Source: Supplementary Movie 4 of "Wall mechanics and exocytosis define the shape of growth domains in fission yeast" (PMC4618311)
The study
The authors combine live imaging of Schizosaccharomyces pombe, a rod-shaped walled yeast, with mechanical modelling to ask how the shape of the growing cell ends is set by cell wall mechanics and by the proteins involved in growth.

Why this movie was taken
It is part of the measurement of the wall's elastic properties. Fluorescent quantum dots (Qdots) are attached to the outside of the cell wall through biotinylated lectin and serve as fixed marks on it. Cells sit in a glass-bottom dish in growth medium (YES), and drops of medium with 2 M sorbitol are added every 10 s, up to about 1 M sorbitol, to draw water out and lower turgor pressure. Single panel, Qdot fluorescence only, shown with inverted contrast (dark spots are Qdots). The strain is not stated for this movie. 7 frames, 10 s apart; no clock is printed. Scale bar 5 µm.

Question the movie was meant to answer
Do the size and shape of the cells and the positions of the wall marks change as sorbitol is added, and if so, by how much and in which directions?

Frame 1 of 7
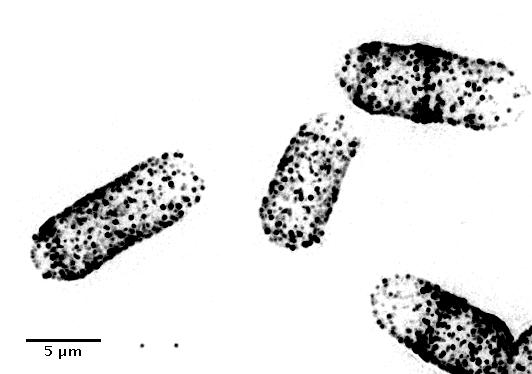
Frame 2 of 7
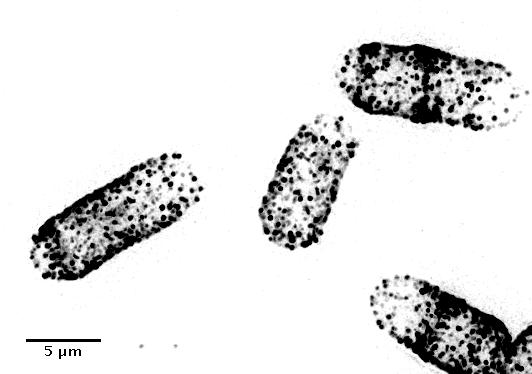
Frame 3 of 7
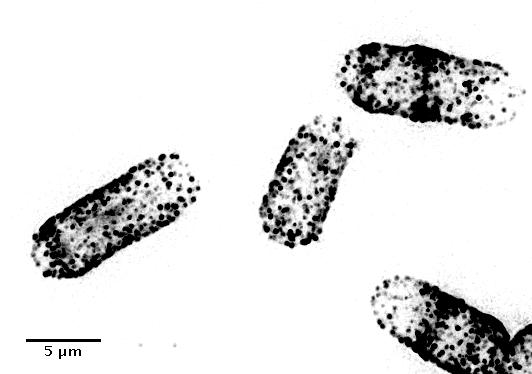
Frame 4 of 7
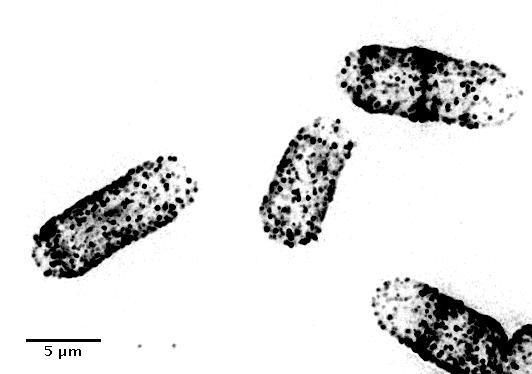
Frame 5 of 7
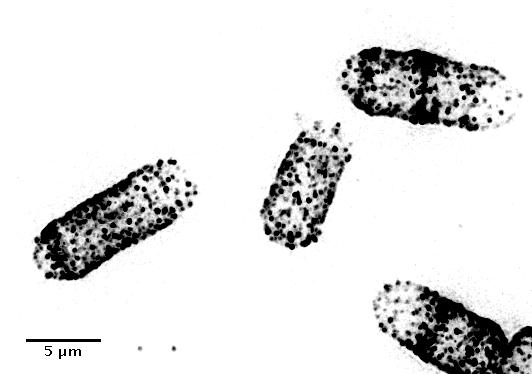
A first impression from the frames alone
The balance of wall recoil shifts during deflation: nearly equal in length and width at first, width-dominated later. By the notes' measurements, length and width fall by similar amounts in the first two steps (about 2-2.5% each by frame 3). Width then leads slightly (totals of about 5-6% and 7% by frame 5) and clearly at the large step (about 6% in length against 9-11% in width). A thin isotropic linear tube under pressure should lose at least twice as much strain around its girth as along its axis at every step. The early near-equality suggests a hoop direction that is stiff under high tension and softens as tension falls, as would happen if glucans were recruited or aligned circumferentially. This is a guess: the last step also contains inward bending, which inflates apparent hoop strain, and the first steps are close to the measurement limit.

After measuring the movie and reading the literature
Yeast wall shrinks almost evenly, then mainly narrows
In one dish, all four gradually deflated fission yeast cells first shortened and narrowed by nearly equal fractions, and then, in one large later step, narrowed clearly more than they shortened; why the balance shifts was not tested.

What cannot be tested comes first: the movie gives no turgor, no depth, no reinflation and no mutant, so the cause of what follows is open. The sample is four cells in one dish.

A fission yeast cell is a pressurised tube whose wall carries twice as much tension around the girth as along the axis. The source paper compares full and deflated cells, reports strains of 0.24 and 0.13, and models the wall as linear and isotropic. The movie holds the steps between, which the paper does not plot.

Seen: I matched wall dots and measured each cell's shrinkage along and across its axis. To frame 3 the cells shorten by 3.0% and narrow by 3.4%; to frame 5 the ratio is 1.19 for whole cells and 1.31 for the mid-section. In step 5-6 they shorten by 6.0% and narrow by 10.3%. The settled ratio from frame 5 to 7 is 1.54 (mid-section 1.77). It exceeds the early ratio in 4 of 4 cells; the whole-cell rise excludes zero in 3 of 4, the mid-section rise in 2 of 4, and treating cells as the unit it falls just short of 5% significance. The method recovers known ratios of 2 and 1.1 in warped images of three of the cells, and glass marks keep their spacing.

Against a simple reading: within frames 1-5 no gradual shift is established (D goes the other way). In step 5-6 the cross-section is not scaled uniformly in any of the 4 cells, so part of that ratio is change of shape. Waisting is clear by frame 7 in A and B. Narrowing then nearly stops while shortening goes on. Volume loss of about 40% suggests that turgor is gone by then (inference).

For something beyond waisting: using only the cell ends for width, the ratio still rises in 4 of 4 cells, though by only 0.14-0.20 in B and C.

My reading: the low early ratio is the firmer half. In 3 of 4 cells the mid-section value excludes the roughly 1.7 expected for the paper's own linear isotropic wall. A wall effectively stiffer around the girth would explain it; adhesion or a non-round section might too. The later rise is probably a mixture of softening and slack-wall narrowing, and loss of hoop reinforcement is only a possibility (25%). Oriented glucans are not shown.

New relative to the nearest opened paper, the source, is the strain path in four cells. Atilgan et al. 2015 was not readable. The deciding experiment is 3D dot tracking in small mixed steps above zero turgor, then reinflation.

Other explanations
These concern the rise, except where stated.

1. Fixed hoop-stiff wall, then collapse/narrowing after turgor loss: about 30%. For: cubic term in 4 of 4 cells in 5->6; more limb than inner hoop loss in 3 of 4 cells (A 11.7 vs 7.0, B 11.8 vs 7.2, C 12.5 vs 9.1; D equal); waisting by frame 7 clear in A and B, weak in C, not significant in D; about 40% volume loss by frame 7, like the 40% protoplast shrinkage reported with sorbitol; 6->7 reverses. Against: settled 5->7 rise persists at cell ends in 4 of 4.

2. Pure hoop stress-stiffening within the tensile range (first reader): about 15%. For: pre-collapse rise in 3 of 4 cells. Against: not significant, D opposite, and 5->6 is not uniform scaling.

3. Artefact of matching, zoom or tilt: about 5%. Against: synthetic control, glass marks, four orientations. D has only 47 dots in 5->6 and 15 mid-section dots over 1->7.

4. Adhesion, scar/septum stiffening or ovality lowering early hoop strain (part 1 rival): about 25%. Inner hoop loss is lower than limb loss in 4 of 4 cells for 1->5, by 0.3-2 points, which leaves this open.

5. Viscoelastic hoop lag: under 5%; in 6->7 the axial strain, not hoop, continues.

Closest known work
Nearest: PMC4618311 (source, opened). Same experiment and both strains, endpoints only. New here: the path between endpoints, in 4 cells, is not at one fixed ratio.
PMC9410708 (opened, passages): walled S. pombe volume responds nonlinearly to osmotic shifts, credited to the elastic wall; no axial/hoop split.
PMC10274794 (opened, passages): S. pombe turgor about 1.0 MPa; no directional wall strain.
PMC4458890 (opened, passages): streptococcal wall stiffens with turgor; cites Deng et al. 2011 in E. coli and says a turgor-mediated stiffening was reported in yeast. Same kind of mechanism, no hoop:axial path.
PMC6763471 (opened, keyword passages): budding yeast shell model; no directional nonlinear result found.
Atilgan et al. 2015 (S. pombe osmotic responses) is cited by these but was not found or read and may contain width/length data.

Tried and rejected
First matching of C and D at 5->6 found too few dots (33, 40) and a false axial expansion in C; redone. Envelope widths from extreme dots were too noisy in B-D. My earlier statement that cross-sections scale nearly uniformly holds for 1->5 and for 5->7 in A, C, D, but not for 5->6, where all four cells deviate. My earlier use of a 1-3 point waist correction was replaced by a direct end-versus-centre test. A pre-collapse drift is not established. Finite-strain geometry alone gives only 1.69->1.80. Turgor per frame could not be inferred because mixing is unknown.

